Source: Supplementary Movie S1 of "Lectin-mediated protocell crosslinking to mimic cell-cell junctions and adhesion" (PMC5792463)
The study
The authors work with giant unilamellar vesicles (GUVs), cell-sized synthetic membrane spheres with no living cells involved. They put sugar-bearing lipids in the membrane, add lectins (sugar-binding proteins), and study how the lectins bind and what the vesicles do.

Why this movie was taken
It is the time-lapse related to Fig. 1a, the basic experiment. The vesicles contain the glycolipid Gb3; in Fig. 1a they are DOPC, cholesterol, 5 mol% Gb3 and 0.5 mol% membrane dye. They received LecA, a four-part bacterial lectin that binds Gb3 and has binding sites on opposite ends (100 nM in Fig. 1a). Green is LecA labelled with Alexa Fluor 488; red is the membrane dye DHPE-TxRed. Confocal imaging with a 60x objective. Three panels: left, merge; middle, LecA; right, membrane. The printed clock runs from 5 to 119 min, about 1 min per frame. Scale bar 10 µm. The white arrow marks a contact area between two vesicles; the pink arrow marks a membrane region the authors follow.

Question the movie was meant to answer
Where on the vesicles is LecA found over time, and do the vesicles' shapes, contacts or arrangement change?

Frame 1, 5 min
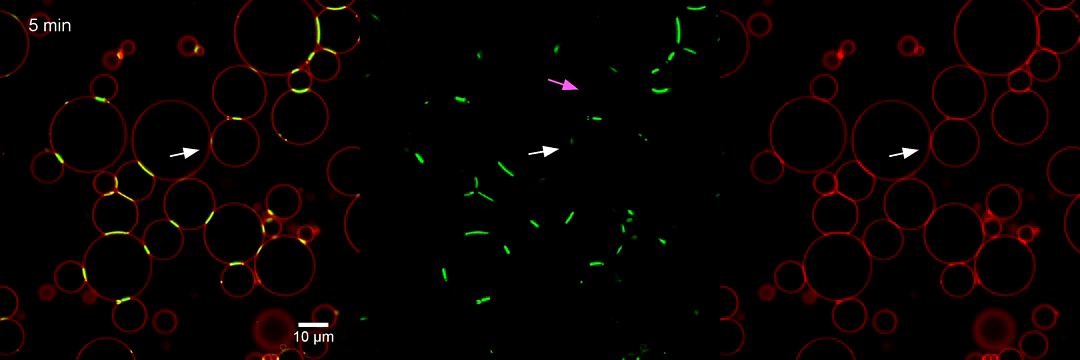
LecA is already acting as a glue between vesicles, because nearly all of its visible signal lies where two membranes meet. Each vesicle is a fluid DOPC and cholesterol bilayer in which Gb3 can diffuse sideways, with its sugar head exposed to the lectin. The LecA tetramer has binding sites on opposite ends, so it can hold Gb3 in two facing membranes at once. Each single bond is reversible, but a tetramer held from both sides should escape much more slowly, and diffusing Gb3 can be trapped beside it. There is no cell, cytoskeleton or energy supply here, so any change must come from binding, diffusion and membrane mechanics.

Five minutes in, the vesicles are linked in chains and clusters, and LecA forms short, sharply bounded plaques at their contacts. Several contacts are flattened or gently curved, suggesting that adhesion is spreading the membranes against each other, while the free membranes remain round and taut. The contact at the white arrow holds only a faint, short LecA patch, so it is probably younger or poorer in lectin. The membrane at the pink arrow shows no clear LecA, although sparse binding could fall below the display range. The movie now tests whether LecA stays confined to contacts and whether adhesion reshapes the vesicles.

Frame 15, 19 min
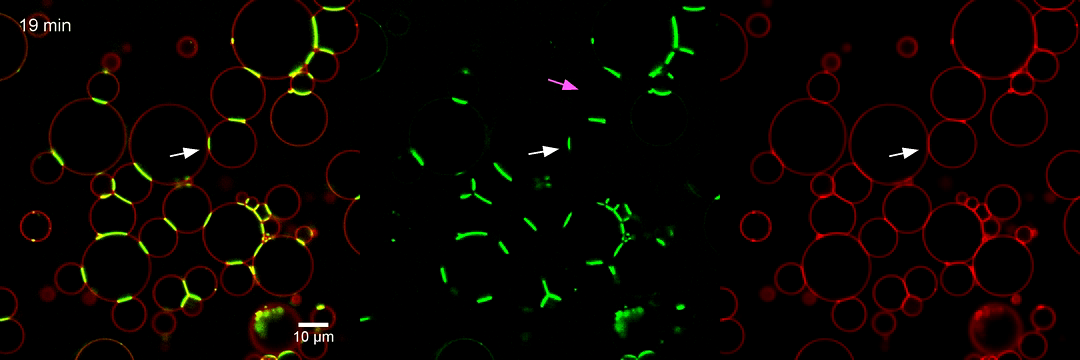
LecA is both strengthening existing contacts and recruiting more vesicles into the cluster. At the white arrow, the faint patch becomes a distinct plaque by about 10 min and keeps growing, from under 1.5 µm long at the start to about 4.5 µm by 19 min. That is expected if tetramers and mobile Gb3 collect where both membranes can be held and draw in the membrane beside them, and it supports the earlier idea of a young contact. Other plaques lengthen too, so adhesion is still gaining membrane against whatever tension opposes it.

New contacts form quickly: a three-armed LecA junction is present by 7 min where three vesicles meet, and small vesicles join along a larger one until their contacts form a nearly continuous chain. They probably drifted or settled in and stuck. A LecA-rich clump, visible by 8 min, also contains membrane dye, suggesting aggregated small vesicles.

By 19 min, a few vesicles show very faint LecA around their free membrane, suggesting one-sided binding, but the pink-arrow membrane still shows none. Free membranes remain round.

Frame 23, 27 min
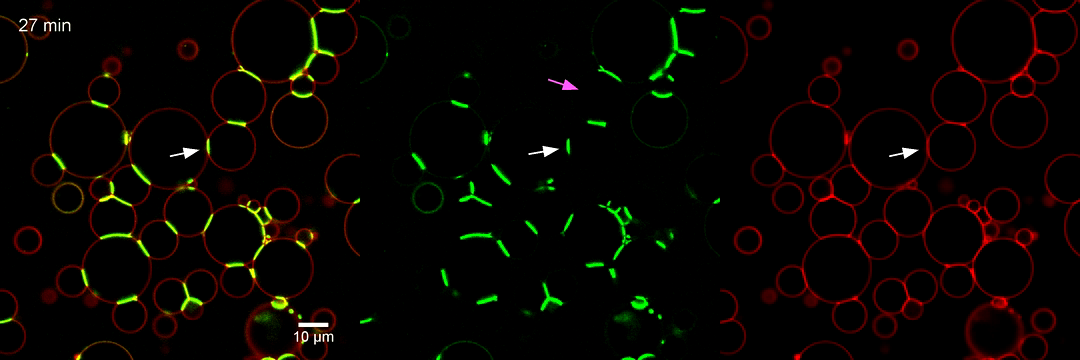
LecA is now clearly binding free membrane as well as contacts, and vesicles differ strongly in how much they carry. A small vesicle that drifts into view by 25 min already has LecA all around its rim without an adhesive plaque, so one-sided binding does not need a neighbour. A similar unattached vesicle nearby shows almost none. Unequal Gb3 content from vesicle to vesicle is a likely reason, though different exposure to lectin is possible. The faint coat seen earlier on a few attached vesicles is clearer, most of all on the one below the large upper-right vesicle, while the pink-arrow membrane still shows no clear LecA.

Adhesion also continues. Two large vesicles, left of the white arrow, gain a bright LecA patch where they meet by 21 min. It is thick and rich in membrane dye, so small vesicles are probably trapped there. A LecA-rimmed small vesicle settles beside the out-of-focus vesicle near the clump. The white-arrow plaque lengthens further, to about 5.5 µm, so existing contacts still gain membrane and lectin while new ones form.

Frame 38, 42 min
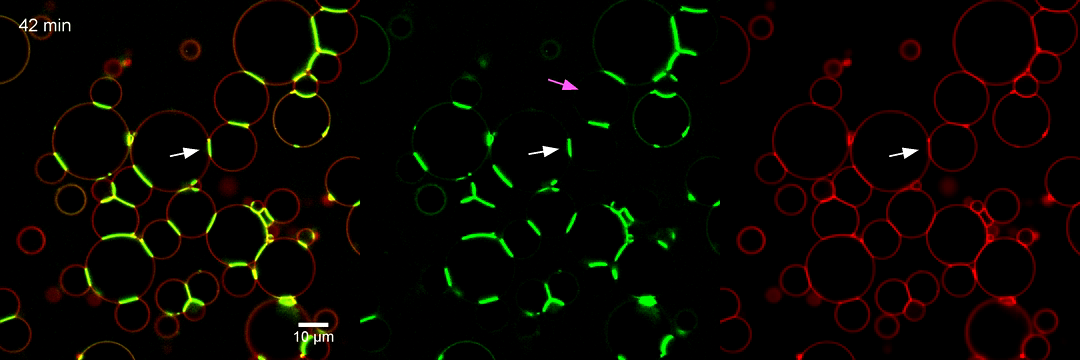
LecA is loading further onto free membranes, at very unequal levels, while its contacts keep growing. The rim of the vesicle attached below the large upper-right one brightens gradually, and faint coats become easier to see on a few others, including one in the lower three-armed junction. The pink-arrow membrane also begins to load: a barely visible LecA rim appears from about 30 min and reaches roughly one seventh of that neighbour's coat by 42 min. Such persistent differences between vesicles sharing the same solution still favour unequal Gb3 content, though this remains a guess. The small LecA-rimmed vesicle loses about a quarter of its coat signal while its membrane dye holds, so defocus is an unlikely cause; bleaching or slow loss of lectin could explain it.

Compact LecA patches also appear on the coated upper-right vesicle, on its outer flank by 28 min and later at its bottom. Captured small vesicles or lectin-lipid clusters could explain them. A LecA-rich, dye-rich body joins the right-edge vesicle by 35 min, probably by sticking of drifting membrane material.

The white-arrow plaque lengthens to nearly 7 µm. Free membranes remain round, so adhesion has not yet visibly overcome their tension.

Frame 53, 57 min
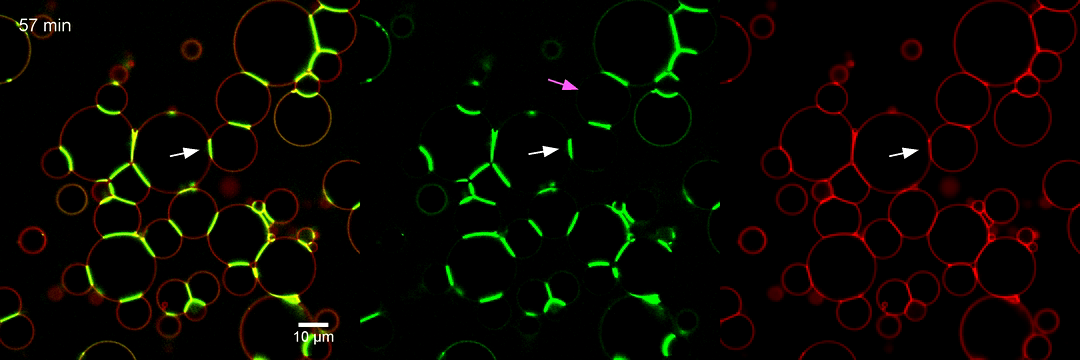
The large vesicle at the left of the cluster abruptly spreads against its neighbours. Between 42 and 43 min its plaques with the two small vesicles above and to its left lengthen and bow into it, and the patch shared with the other large vesicle becomes a long plaque that joins a new three-way junction. A contact below grows further by 49 min, and afterwards this arrangement holds.

The same vesicle's LecA coat falls to about a fifth of its earlier level by 44 min, suggesting that LecA and Gb3 moved from free membrane into the expanding contacts; it then starts to return slowly. The vesicle's cross-section also shrinks by about 9% in that minute and does not recover, which fits a sudden loss of volume and tension, perhaps through a transient pore. In other giant vesicles such pores last under a second (PMC4197780), too brief for this movie to catch. The softer vesicle would then yield to its tighter neighbours, but no leak is seen and a change in height could contribute.

Elsewhere, the compact patches on the coated upper-right vesicle leave the plane by 45 min, so they are mobile or loosely held. The white-arrow plaque lengthens slowly to about 7.5 µm, and the pink-arrow rim gains a little more LecA while staying faint.

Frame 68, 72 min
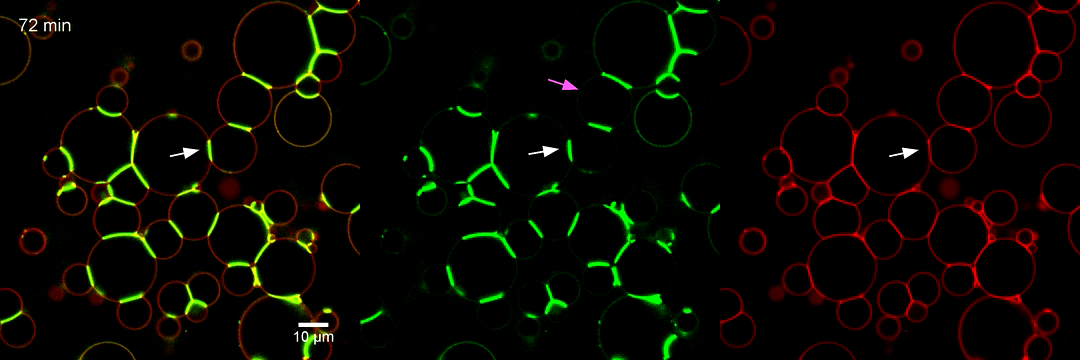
LecA converts from a one-sided coat into an adhesive contact when a coated vesicle finds a neighbour. The LecA-rimmed vesicle lying free below the left end of the cluster is captured between 60 and 61 min, when a small dye-bright vesicle appears between it and the small vesicle above, and a bright patch forms at the docking site. The patch thickens over the next few minutes. Meanwhile the captured vesicle's rim falls to about half by 62 min. Bleaching alone is an unlikely cause, because the coated vesicle at upper right keeps its rim. More probably, coat LecA and Gb3 diffuse into the contact and stay there once tetramers bridge both sides, which supports the redistribution suggested at 57 min. The large left vesicle holds its new shape while its coat keeps returning, so emptied free membrane can load again, probably from lectin in solution.

Recruitment continues elsewhere: LecA-rich patches appear on the right-edge vesicle and beside the large lower-right one, probably from stuck membrane material.

The older junctions hold their layout, and the white-arrow plaque still creeps longer, to about 8 µm. The pink-arrow membrane keeps a thin, faint LecA rim that changes little.

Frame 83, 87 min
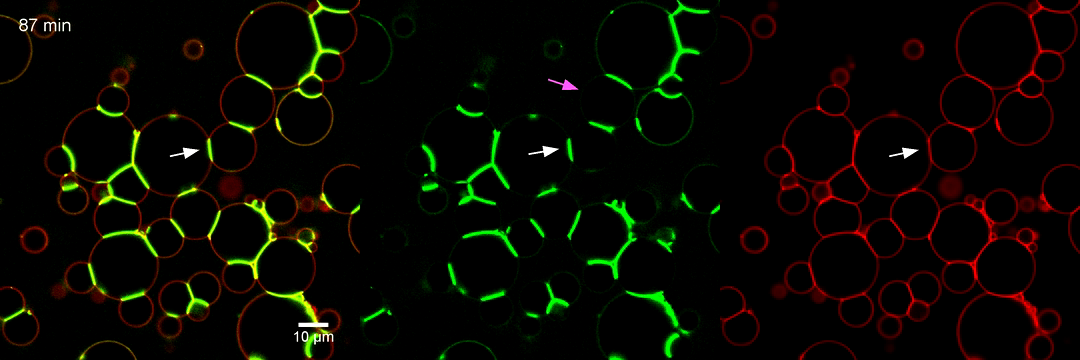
LecA contacts are now merging where vesicles crowd together. Right of centre, a small vesicle wedged between two larger ones had a short LecA plaque on each, separated by a gap from the plaque joining the large pair. The gap persists to 76 min but closes by 77 min, leaving a continuous three-armed junction that then holds. Probably the adhesive edges zipped across the last unbound membrane after a small shift in vesicle position.

Recruitment also continues. Between 77 and 79 min, a thick, LecA-rich and dye-rich band appears down the right flank of the large lower-right vesicle, extending from its upper contact, and it stays. Its abruptness suggests that a lectin-glued membrane aggregate docked or swung into the plane, rather than gradual LecA binding. A compact LecA patch also reappears on the coated upper-right vesicle by 82 min, again without an obvious neighbour.

Most older junctions hold, and the white-arrow plaque lengthens only slightly, to about 8.5 µm, so its growth is slowing. The pink-arrow membrane keeps its faint LecA rim at a nearly constant level. Its loading has levelled off, as it has on several neighbours, each at a different coat density, which suggests a balance between binding and loss or a limited supply of lectin.

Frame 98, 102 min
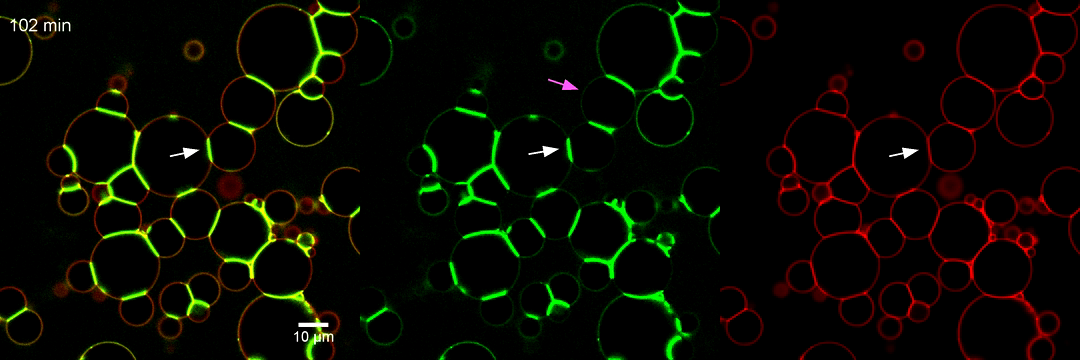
LecA signal now rises on every free membrane together. After a plateau, the faint pink-arrow rim doubles between about 90 and 100 min, and coats on its neighbours, the coated upper-right vesicle and an unattached vesicle brighten over the same minutes by about one and a half to two and a half times. The faint haze outside the vesicles rises too, while their interiors stay dark and the membrane dye is unchanged. A shared timing points to a shared cause: more lectin reaching the vesicles, or a brighter LecA readout. Coats still differ greatly between vesicles, so loading remains unequal. Compact LecA spots shift around the upper-right rim, supporting their mobility.

Between 101 and 102 min, the plaque between the large left vesicle and the small one above it straightens, having bowed into the large vesicle since 43 min. A flat interface implies nearly equal pressures. The small vesicle's cross-section falls by over a quarter in the same minute, so it probably lost volume and pressure; no leak is seen.

A LecA-rich arm extends from the small vesicle on the lower-right flank toward the main junction, and the thick band below partly thins at 102 min, so that aggregate may be loosely held. The white-arrow plaque reaches about 9 µm.

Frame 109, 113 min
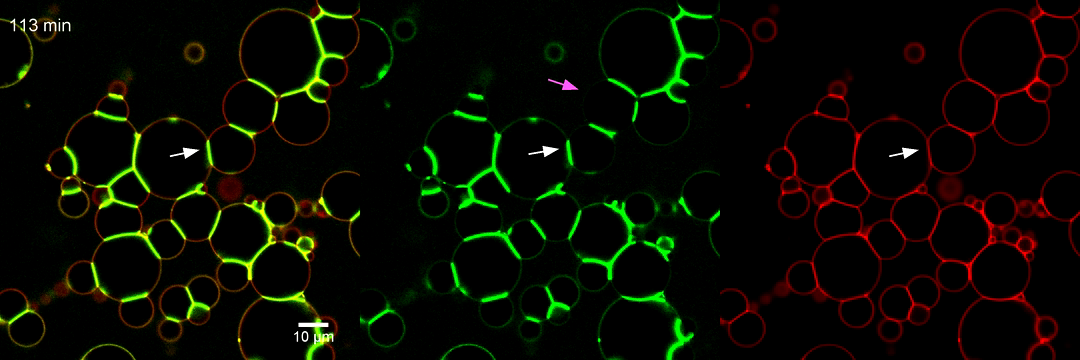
LecA is being pulled from free membrane into new contacts as the coated upper-right vesicle spreads onto its neighbours. Its bright rim and small mobile clusters persist, and at 108 min a small vesicle sticks to its outer flank through a LecA patch, shifts along the rim, and is gone by 110 min. By 111 min a plaque extends along the large vesicle above, and the membrane comes against the pink-arrow vesicle. A plaque fills that second contact by 112 min, the two plaques meet in a three-way junction by 113 min, and the free rim drops to about a third of its earlier signal.

The pink-arrow vesicle's rim, steady since about 100 min, falls to well under half between 111 and 113 min, only once its own contact forms. The large vesicle's rim also dims slightly. Fading in step with each contact fits tetramers and Gb3 diffusing into the junction and being held there; uniform bleaching would not spare the plaques. The vesicles' cross-sections barely change, so nothing here shows a sudden loss of volume, and what released the spreading is open.

A small vesicle held by a forked LecA patch is at the left end of the contact below the white-arrow pair from 103 min and at its right end by 113 min, so captured material can move. The white-arrow plaque lengthens slightly, to about 9.5 µm.

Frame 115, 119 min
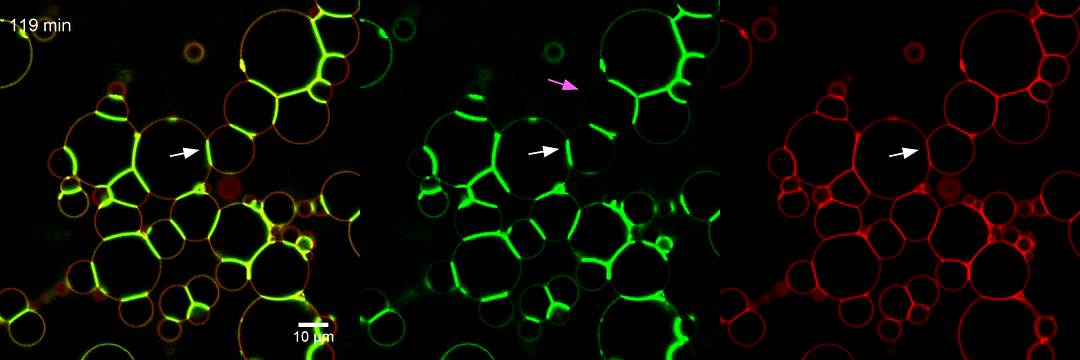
The adhesive network ends in a new balance: the three-way junction formed by 113 min holds its shape while the plaques stay bright. The pink-arrow membrane stays at its lowered, faint level, and the upper-right vesicle's rim recovers only slightly, to little more than a third of what it was. That supports capture of LecA and Gb3 by the contact over a passing focus change, although no lectin was tracked directly.

The remaining activity is in small, mobile bodies. A LecA-rich, dye-rich patch shows on the left flank of the large upper vesicle at 117 min, is out of view at 118 min and is larger at 119 min, probably membrane material moving along the rim or through the plane. A compact LecA patch on the outer rim of the left small vesicle is gone by 114 min, and others come and go where the captured coated vesicle meets the small vesicle above it, so contact edges seem to hold such material only loosely.

The white-arrow plaque and other contacts hold. Over two hours, the white-arrow plaque has grown from under 1.5 µm to nearly 10 µm. LecA has concentrated mainly at contacts, coated free membranes unequally and reversibly, and repeatedly reshaped vesicles into flattened, foam-like junctions.

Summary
LecA works as a two-sided glue. Tetramers hold Gb3 in two facing membranes, and because lectin and lipid probably diffuse in the fluid bilayer, they can collect where vesicles touch. At 5 min LecA formed short plaques almost only at contacts. The faint white-arrow plaque became bright by about 10 min and kept lengthening, fast at first and then slowly, from under 1.5 µm to nearly 10 µm. Drifting vesicles and membrane material kept joining, so the cluster filled in. By 27 min some free membranes carried a LecA coat; the pink-arrow membrane gained a faint one from about 30 min, levelled off, and brightened with all other coats between about 90 and 100 min. Adhesion also advanced in steps: the large left vesicle spread against its neighbours between 42 and 43 min, a coated vesicle was captured at 61 min and its rim dimmed, and separate plaques merged by 77 min. Between 110 and 113 min the coated upper-right vesicle spread onto two neighbours, and its rim and the pink-arrow rim faded. This foam-like junction held to 119 min. Spreading probably reflects adhesion working against membrane tension, which was not measured.

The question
LecA is found mainly at contacts throughout, with weaker, unequal and reversible coats on free membrane. Compare contact-only signal at 5 min, selective coats at 27 min, the rimmed upper-right and pink-arrow vesicles at 102 min, and their faded rims at 119 min. Contacts lengthen and multiply, vesicles cluster, and round membranes flatten into junctions, as the left cluster shows by 72 min and the upper-right group by 119 min. The movie answers clearly where LecA sits and that shapes and arrangement change. It answers the cause only partly: without LecA-free or Gb3-free vesicles here, and with one optical plane, crosslinking is inferred. Plaque signal is also at the top of the display range, so their growth shows as length better than as brightness.

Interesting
First, free rims dim as contacts grow (43, 61 and 111–113 min), and on the left large and captured vesicles they later refill. LecA and Gb3 may move into bridging bonds, with slow reloading from solution. The pink-arrow rim falls only when its own contact forms. I am confident of the dimming, moderately of the transfer. Photoactivating LecA on a free rim, or summing its signal over whole vesicles in 3D, would test it.

Second, spreading can be sudden after long stability. The large left vesicle lost about 9% of its cross-section at 42–43 min, and the small one above it over a quarter at 101–102 min, which fits volume loss through a transient pore; such pores release contents and tension in other giant vesicles (PMC4197780). The upper-right spreading shows no such step, so one cause may not fit all. An encapsulated dye would report leakage, and micropipette or osmotic control of tension should shift the timing.

Third, vesicles in the same solution carry very different coats, clear by 27 min and still so after the shared rise at 90–100 min. Unequal Gb3 content is likely but unproven, since contacts also compete for lectin. Fluorescent Gb3 could be compared with LecA binding on isolated vesicles. If Gb3 is unequal, coat brightness should follow it vesicle by vesicle. The shared rise itself could be more free lectin or a brighter readout; a reference bead would tell them apart.

